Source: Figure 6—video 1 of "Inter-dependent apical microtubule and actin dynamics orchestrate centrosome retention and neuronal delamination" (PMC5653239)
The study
The authors film cells in the embryonic chick spinal cord to ask how the cytoskeleton at the apical end of neuroepithelial cells, the end at the ventricular surface, is organised, and how it behaves as newborn neurons leave the neuroepithelium (delamination).

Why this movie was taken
To follow actin and microtubules together in the same living cell. Neural tubes were electroporated with F-tractin-td-Tomato (red, actin), EMTB-GFP (green, a microtubule-binding protein) and pCIG-Neurog2, which promotes neuronal differentiation and also puts GFP in the nucleus. No drug is mentioned for this movie. Transverse slices were cultured and imaged by wide-field microscopy; frames are maximum intensity projections of deconvolved stacks, taken every 10 min. Only the apical region is shown. The three stacked panels appear to be merge (top), green (middle) and red (bottom). The printed clock runs from 80 to 810 min in the usable frames. No scale bar or apical-basal orientation is marked in the frames seen.

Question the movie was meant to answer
How do the actin and microtubule signals in the apical region of a differentiating cell behave over time, and how do they relate to each other in space?

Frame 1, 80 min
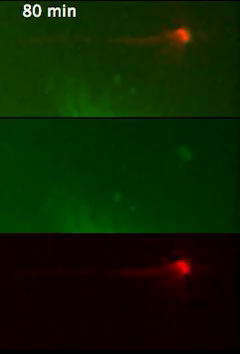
The neuroepithelial cell seen here is probably still attached at the ventricular surface: F-tractin reports a dense actin mass at the tip of a long, thin process, as expected of an apical endfoot. No orientation is marked, so I am inferring that this bright end is apical and that the process runs basally toward a cell body out of view.

In the neural tube, such cells span the wall, and their endfeet are held together by cadherin-based adherens junctions linked to an actin cable. Microtubules typically extend from the apical centrosome, at the base of the primary cilium. Neurog2 pushes cells toward neuronal fate; in earlier work on this tissue, newborn neurons constrict and then shed their apical tip, leaving junctions and cilium behind as the process withdraws. The movie probes how actin and microtubules are arranged around that event.

At this moment actin is concentrated in the endfoot and much weaker along the process, which is continuous with it, so neither abscission nor withdrawal is evident. EMTB gives only a faint patch overlapping the actin-rich tip, suggesting some microtubules there, though a projection cannot separate their depths. The other EMTB-channel spots and haze may belong to neighbouring cells, or to nuclear GFP from the Neurog2 construct.

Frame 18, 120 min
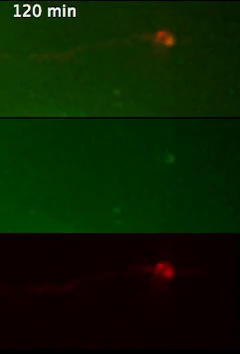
The endfoot is reorganising while still attached to its process. F-tractin first rounds up from an irregular, tapering mass into a compact knob, mostly by 90 min. By 120 min the actin inside it is uneven, with bright lobes around a dimmer centre. This could be a cortical or junctional actin ring seen obliquely, though blur and projection could also produce it.

The EMTB signal narrows more gradually, from a broad patch or arc to a small spot at the edge facing away from the process. Microtubules may be gathering there, perhaps around the apical centrosome, but loss of microtubules or a change in focus would look similar, and no centrosome marker is present. The actin knob shows no comparable shrinkage, so I would not call this apical constriction.

The tip has also shifted steadily toward the process, which is now fainter and bent. A neighbouring EMTB-channel spot moves the same way by a similar amount from 90 to 120 min, so slice drift explains most of this and withdrawal need not be invoked. The process still reaches the knob, so abscission is not evident.

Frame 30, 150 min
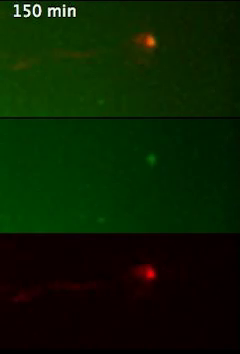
The endfoot is now concentrating its actin and microtubules at the same place, its outer, presumably ventricular, face. The lobed knob first flattens along that face at 130 min. By 140 min F-tractin has condensed into one bright focus there, with a dimmer wedge tapering toward the process, and this persists at 150 min. This fits early apical constriction, probably an actomyosin-driven narrowing of the junctional ring, although a tilting endfoot could look similar.

EMTB broadens at 130 min, then becomes a compact, brighter spot over the actin focus. The narrowing at 120 min was therefore not a steady trend. Microtubules may be gathering within the constricting actin, perhaps near the centrosome, but projection cannot show whether actin encloses them.

A separate EMTB-channel spot shifts in roughly the same direction, so drift probably explains much of the tip's movement. The process is undetectable just behind the endfoot at 150 min; thinning or defocus could explain that gap, so it does not establish abscission.

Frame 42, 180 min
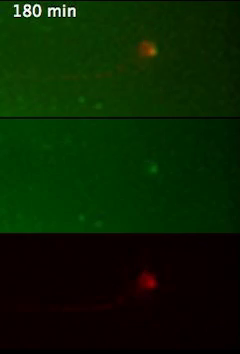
The endfoot is still attached and its actin is still being remodelled, so the single focus at 150 min was not a committed constriction. By 160 min F-tractin has spread into a broad, lobed cap. At 170 min it forms two lobes, one nearer the process and one at the outer, presumably ventricular, face, and by 180 min these have merged into a dimmer, rounded mass. Reversible actomyosin contraction could produce this, as could a ring-like junctional belt tilting in view.

EMTB changes alongside actin: it weakens and stretches into an arc at 160 min, then returns to a compact spot on the outer actin lobe. Microtubules therefore seem to stay associated with the outer face, though the two signals overlap only in projection.

The process reaches the knob again at 160 min, so the earlier gap was not abscission. By 180 min it is thin, bent and slightly beaded near the endfoot, possibly thinning, but actin is dimmer overall, so a focus change could contribute.

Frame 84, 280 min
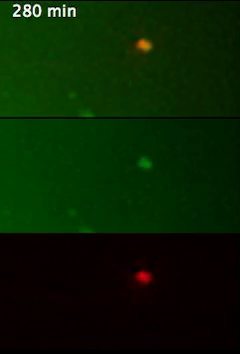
The endfoot dims and then condenses its actin and microtubules together, but the tight state is already loosening by the end of the interval. F-tractin gathers briefly into a focus at 200 min, dims and broadens at 210-230 min, then doubles in brightness as a tight focus at 240 min. That focus lasts to 260 min before broadening by 280 min. Renewed actomyosin constriction of the junctional belt would fit, and it lasts longer than the focus at 140-150 min.

EMTB does not simply disappear and return: it is barely visible at 210 and 230 min but forms a small distinct spot at the outer edge of the actin at 220 min. By 240 min it is a compact spot overlapping most of the actin focus, and at 270 min it stretches across the process axis. Microtubules may be regathering inside the narrowed actin. Neighbouring EMTB-channel spots do not brighten from 230 to 240 min, which argues against field-wide refocusing, although this endfoot could have tilted.

The process straightens from its bow at 190 min to a nearly direct line by 230-250 min, possibly under tension, but is bowed again by 270 min. It is barely detectable at 280 min, so abscission remains unproven.

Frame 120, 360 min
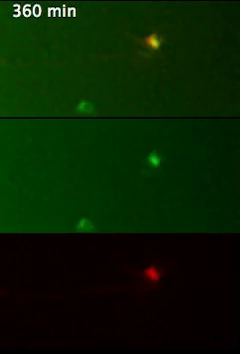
The endfoot stays attached while its actin and microtubules go through another cycle of reshaping, so the compact state at 240-260 min was again temporary. At 290-300 min both signals elongate together, roughly across the process axis, and EMTB becomes two-lobed. This could be a junctional belt relaxing or tilting until it is seen more nearly edge-on. They are drawn back into a small knob by 310 min, which is dimmer by 320 min.

At 330-340 min both markers brighten into a tight focus, consistent with renewed actomyosin constriction. F-tractin then dims and broadens from 350 min, while EMTB broadens at 350 min and is bright and compact again at 360 min. A neighbouring EMTB-channel structure at the field edge also brightens at 330-340 min, so refocusing could contribute to the increase. EMTB peaks slightly to the outer, presumably ventricular, side of the actin, but by a small amount, about a fifth of the knob's width for most of this interval. A fixed offset between the two channels could produce that.

The process is clear again at 320 min and visibly joins the endfoot at 350 min, so its near-disappearance at 280 min was not abscission. It remains bowed, arguing against sustained tension.

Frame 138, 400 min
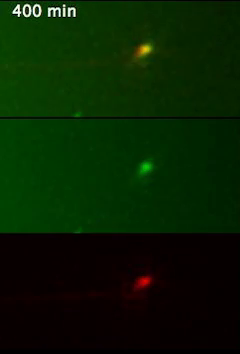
The endfoot goes through another quick cycle of opening and condensing, with actin and microtubules changing shape together. At 370 min F-tractin dims and spreads into an arc with a faint hooked extension on its process-facing side. By 380 min it forms a wedge, broad at the outer, presumably ventricular, face and tapering into the process, so the cell is still attached. At 390 min actin is a bright focus again, and at 400 min it remains compact but slightly elongated along the process side. Repeated actomyosin contraction and relaxation of the junctional belt could do this, as could tilting of the endfoot.

EMTB follows the same sequence, with a weak microtubule signal accompanying the hook and the wedge. Its peak stays a little outside the actin peak by a nearly constant amount while the endfoot changes shape. A fixed channel offset could produce this as easily as microtubules anchored at the apical tip. A neighbouring EMTB-channel structure also looks clearer at 390 min, so refocusing may exaggerate the brightening. That structure and the tip both shift by 400 min, probably from drift. The long process is clear at 400 min, and its faintness close to the endfoot does not establish abscission.

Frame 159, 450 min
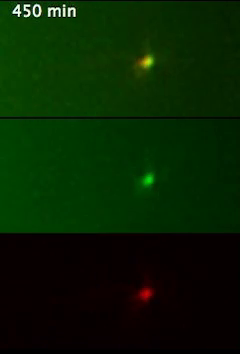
The endfoot settles into a compact state again after one brief opening. At 410 min both signals broaden, and EMTB becomes notched. By 420 min they have condensed into a bright, round focus, then stay small through 450 min as F-tractin dims. A contracting junctional belt could produce this, with less actin remaining in the tip as it narrows, but a focus change could also dim F-tractin. EMTB stays compact and dims less, which weakens field-wide defocus as the whole explanation.

EMTB still peaks slightly outside the actin, by the same small amount as before. Because that margin does not respond to opening or condensing, it is weak evidence for microtubules anchored beyond the actin; a fixed channel offset would look the same.

The long process fades after 410 min, and by 450 min only a short, very faint actin streak and a diffuse skirt remain behind the knob. That could be thinning before detachment, but similar gaps have closed before, so abscission is not shown. The tip shifts sideways from 420 to 450 min. The only neighbouring EMTB-channel spot lies at the field edge and comes and goes, so it cannot test whether this is drift.

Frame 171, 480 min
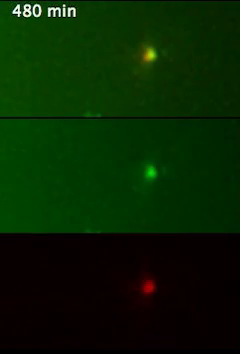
The endfoot briefly extends actin and some microtubules toward its process before becoming a single compact knob again. At 460 min F-tractin runs back from the knob in a short, forked extension, with weaker EMTB along part of it. By 470 min the extension has condensed into a small second spot just behind the main focus, carrying both markers. It could be a local swelling of the process or a short-lived protrusion from the subapical membrane. In this tissue, subapical lateral protrusions are known to contain both actin and microtubules [PMC8995095]. It could also mark a narrowing neck, but by 480 min the spot is gone, either merged into the knob or out of focus.

A faint process is visible toward the tip at 470 min, so its faintness at 450 min was not abscission. It is lost again at 480 min, which is equally inconclusive.

The second spot also helps to read the recurring margin of EMTB outside actin. Its EMTB is displaced from its actin in the same direction and by about the same amount as in the main knob. A steady margin shared by two separate structures is most simply a channel offset, so it should not be taken as apical polarity. The weaker EMTB behind the knob shows that microtubules are probably not confined to the tip.

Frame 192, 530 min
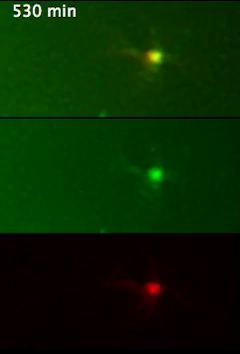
The endfoot stays attached and goes through a slower opening before condensing again. At 490 min F-tractin forms a wedge toward the process, and at 500 min a long, nearly straight process reaches the knob, so its absence at 480 min was not abscission. From 500 to 520 min actin and EMTB both stretch across the process axis, then round up into a brighter focus by 530 min. A junctional belt relaxing and recontracting under actomyosin would fit, as would an endfoot turning edge-on and back.

EMTB matches the actin closely in size and shape throughout, apart from the same small, steady displacement as before. Weak EMTB also follows the first part of the process, which is wavy again, supporting microtubules that run from the tip into the process.

At 530 min faint strands of actin, and more weakly EMTB, also radiate from the knob in other directions, including beyond its outer face. They may be the actin- and microtubule-containing lateral protrusions described for these endfeet [PMC8995095], but deconvolution around a bright spot could create similar rays.

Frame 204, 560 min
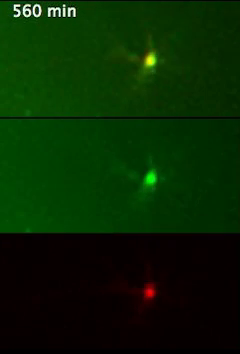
The endfoot condenses its actin further while its microtubules become less strictly confined to a round spot. At 540 min F-tractin is slightly elongated across the process axis. By 550 min it has gathered into a brighter, rounder focus, and by 560 min it is smaller still. Renewed actomyosin narrowing of the junctional belt would fit, though earlier foci like this one reopened.

EMTB also brightens at 550 min, then draws out into a spindle by 560 min, with faint extensions from both ends and along the start of the process. Microtubules may be splaying from a common site near the apical tip. The brightest EMTB is now near the top of the display range, so any further gathering at the centre would not show.

The radiating strands are clearer in EMTB than at 530 min. One keeps a fixed direction across the process axis and stays aligned with the knob in each channel, as an optical pattern would. The strand on the process side changes angle, which favours a real protrusion or a flexing process.

The process is straight and joined to the knob at 540 min but only faint in F-tractin by 560 min, so abscission is still not shown.

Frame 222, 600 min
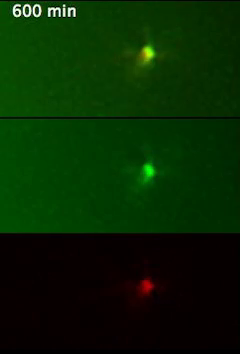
The endfoot is still attached at 580 min and passes through another opening and partial recondensation, so the tight actin focus at 560 min was again temporary. EMTB rounds up by 570 min, so any microtubule splaying was brief. By 580 min F-tractin dims in the knob and extends back into a wedge that leads to a long, faint, bowed process. A small, separate EMTB spot lies on this wedge, as near 470 min, suggesting microtubules or a local swelling at the start of the process.

At 590 min both markers form two lobes across the process axis, then merge into one knob by 600 min. A junctional belt opening and recontracting would fit, as would tilting. The two signals keep almost the same outline through this cycle, with only their usual small offset, so actin and microtubules appear to share one domain that changes shape as a unit.

Only a short streak remains behind the knob at 600 min and the long process is lost, which remains inconclusive. The radiating strands now form a near-symmetrical cross, so I would lean more toward an optical pattern than protrusions, apart from the changing strand on the process side.

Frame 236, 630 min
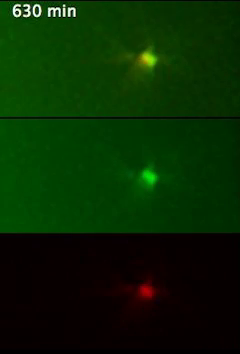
The endfoot gradually opens again and, by the end of the interval, has rounded without condensing. At 610 min F-tractin stretches across the process axis. By 620 min it spreads into a ragged skirt on the inner, process-facing side, while EMTB widens too, bending into a crescent along the outer, presumably ventricular, edge. By 630 min both form a single knob, but it is dimmer and just as broad, so actin and microtubules have not regathered into a tight focus. Partial relaxation of an actomyosin belt would fit, as would tilting of the endfoot.

The two markers broaden together and their peaks remain no further apart than usual, even at 620 min when their outlines differ most. That supports a shared actin-microtubule domain more than a separation into an outer microtubule zone and an inner actin zone.

A faint, diffuse F-tractin streak runs back from the knob at 630 min, probably the start of the process, so detachment is still not shown. The radiating strands travel with the knob as it shifts, which fits an optical pattern but would also be true of attached protrusions.

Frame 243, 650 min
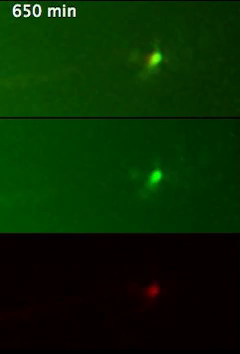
The endfoot narrows again, and its actin falls relative to its microtubules. F-tractin shrinks by 650 min to a small, dimmer spot, while EMTB brightens, first stretching across the process axis at 640 min and then tightening into a slanted oval. Contraction of the junctional belt with some actin disassembly could do this, though bleaching of the actin reporter remains possible. EMTB brightening as actin dims argues against simple defocus.

EMTB keeps its usual small displacement from the actin, so the narrowing does not visibly move microtubules relative to actin. Weak EMTB trails back from the oval, with a separate faint patch nearer the process, probably microtubules or swellings below the tip.

A long, faint process leads to the knob at 640 min, so its near absence at 630 min was not abscission. At 650 min only its distant part is visible, an inconclusive gap. The tip moves outward, away from the process, which gives no sign of withdrawal, though drift could contribute.

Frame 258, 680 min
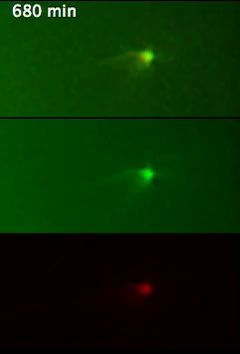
The endfoot is still attached and keeps a compact core while its process-facing side is repeatedly remodelled. EMTB rounds up from its slanted oval at 660 min and broadens slightly at 670 min. F-tractin stays a small focus with a short tail, then spreads by 680 min into a wedge leading into the process. Relaxation of an actomyosin belt would fit, but so would tilting.

EMTB-positive extensions behind the knob change quickly: a short process-side tail at 660 min, a long thin strand in a different direction at 670 min, and a curved process at 680 min. Because these change direction, they are less likely to be optical than the persistent cross. The second, oblique tail has kept its direction for many frames and could be optical. Microtubules probably run from the tip into a flexing process, although the 670 min strand could belong to a neighbour or be a lateral protrusion.

The process joins the knob at 680 min, so the gap at 650 min was not abscission. The tip moves back toward the process by 680 min, reversing its earlier outward shift; drift could explain this.

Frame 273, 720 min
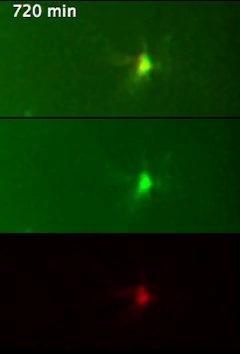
The endfoot stays attached and spreads over this interval, so the compact core at 660-680 min has opened again. F-tractin broadens steadily from 690 to 710 min. EMTB stretches across the process axis at 690 min, draws into a wedge pointing into the process at 700 min, and forms a bar across the axis again at 710 min. By 720 min EMTB covers its largest area so far, about twice that at 680 min, still elongated across the axis, with broad F-tractin beneath it. A junctional belt relaxing or tilting edge-on would fit. The total EMTB signal in the tip rises more than F-tractin, so microtubules may be accumulating there, but the signal reaches the top of the display range and refocusing could add to it.

The process is clearest at 710 min, when both markers run continuously from the knob into a curved shaft, strengthening the case for microtubules extending into it. Its angle at the knob changes from 680 to 710 min, so the process is probably flexing. At 720 min only a faint, mainly F-tractin streak remains, which does not show abscission.

The tip shifts sideways, across the process axis, rather than withdrawing along it; drift could explain this.

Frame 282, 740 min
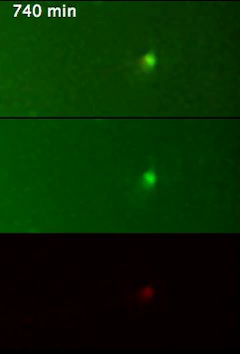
The endfoot collapses from its broad state at 720 min, losing actin signal first and then microtubule signal, and ends as a small, rounded knob. At 730 min F-tractin shrinks and weakens while total EMTB is unchanged; by 740 min F-tractin has fallen to about half its 720 min peak, and EMTB has shrunk and dimmed less. Actin may be disassembling as the tip narrows, with microtubules dispersing afterward. Defocus could contribute to the joint dimming, but would not by itself explain why actin falls first. Similar low points have recovered before, so this is not yet a committed loss.

The process-side streak shortens by 730 min and is almost gone at 740 min, leaving a faint actin skirt. Detachment is possible but not shown.

Most radiating strands vanish as the knob dims. That fits an optical pattern around a bright spot. Newborn neurons in this tissue also withdraw their subapical lateral protrusions before delaminating [PMC8995095], which would look similar, so the movie cannot decide between them. The tip shifts outward rather than withdrawing; a faint neighbouring EMTB-channel spot moves the same way, so drift probably contributes.

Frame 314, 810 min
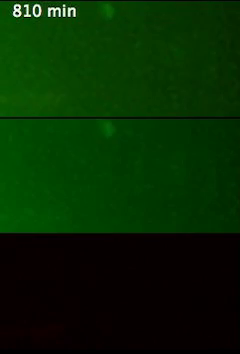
The cell now appears to give up its apical endfoot and withdraw its process, the first sustained retraction in the movie. At 750 min EMTB partly recovers as a short bar across the process axis, but actin stays weak. By 760 min both are in a small knob and F-tractin has shrunk further, so the dimming at 740 min probably began a lasting loss. EMTB now lies further outside the actin than its usual small offset, which may be a real difference in how the two leave the tip.

By 770 min the knob has become a faint spindle along the process axis. It then retreats steadily toward the presumed cell body, by roughly one and a half to two knob-widths every 10 min. Both markers retreat together, and by 800 min they form a thin strand with a small actin spot at its inner end. At 810 min only F-tractin haze is left further along the same path. A neighbouring EMTB-channel structure drifts sideways but little along the process axis, and stays visible, so drift or a field-wide focus loss cannot easily explain the retreat.

Abscission could have released the process. No shed remnant is visible at the old tip position, but neither marker reports membrane. In a companion Neurog2 movie with a membrane marker, a small membrane particle stays at the ventricular surface while the EMTB-bright tip withdraws. A particle lacking actin and microtubules could therefore be missed here, and whole-endfoot detachment also remains possible.

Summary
A neuroepithelial cell is normally held at the ventricular surface by an apical endfoot, with an actin belt at its junctions and microtubules near the centrosome. Here F-tractin reported an actin-rich tip on a long process at 80 min, with weak EMTB signal. The tip's early shift toward the process, to 160 min, was matched by a neighbouring spot and was mostly drift. From about 90 to 730 min the endfoot repeatedly opened and condensed. Tight actin foci at 140-150, 240-260, 330-340, 390, 420, 550-560 and 650-670 min each reopened, consistent with reversible actomyosin contraction, although tilting or focus changes could contribute. Weaker EMTB at times ran into the process. The process often faded near the tip but reappeared, so those gaps were not abscission. The endfoot was broad at 720 min, then collapsed: actin fell first, by 730-740 min, and EMTB followed by 760 min. From 770 to 800 min the tip became a spindle and retreated steadily toward the presumed cell body, leaving only F-tractin haze further along that path at 810 min. This was probably delamination, but abscission itself was not resolved.

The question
The movie answers this partly. Actin and microtubules share a small, dynamic domain at the tip, and mostly broaden and condense together (280-300, 410-420, 500-530, 590 min). They are not identical: EMTB was barely visible at 210 and 230 min while actin remained, with a distinct spot between them at 220 min. It brightened at 640-650 min as actin weakened, and outlasted actin at 730-750 min. EMTB clearly sat on the outer, presumably ventricular, side of a larger actin mass at 120, 170-180 and 220 min. For most of the movie after 330 min, its outer margin was small and nearly constant, and a separate second spot at 470 min showed the same displacement. That margin is most simply a channel offset, not evidence of polarity; only at 750-760 min did it widen again. Both signals then retreated together. Projection cannot show whether actin encircles microtubules, or which drives the other.

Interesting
1. The endfoot condensed and reopened many times before withdrawing, so constriction may be pulsatile rather than one committed step. Confidence is moderate, because tilting and sparse sampling could mimic or hide pulses. Faster three-dimensional imaging with myosin and ZO-1 reporters, then acute myosin inhibition, would test it.

2. Peak EMTB rose about sixfold or more between 80 and 420 min, while F-tractin foci still reached their starting brightness as late as 550-560 min. Apical microtubule enrichment or stabilisation could do this. Reporter accumulation is at least as likely, because neighbouring EMTB-channel spots also brightened. Confidence is low. Ratio measurements against a membrane marker and non-Neurog2 controls, with EB3 imaging of growing microtubules, would help.

3. The tip lost most of its actin before it moved, then the retreating strand carried a small actin spot, clearest at its inner end at 800 min. No remnant was visible at the old tip position, but no membrane marker was present; in a companion movie with one, a membrane particle stays behind as the EMTB-bright tip withdraws. The endfoot may have dismantled its actin before release, or shed a particle these markers cannot show. Confidence is high in the retreat but low in the mechanism. Membrane, N-cadherin, cilium and centrosome markers would separate these possibilities.

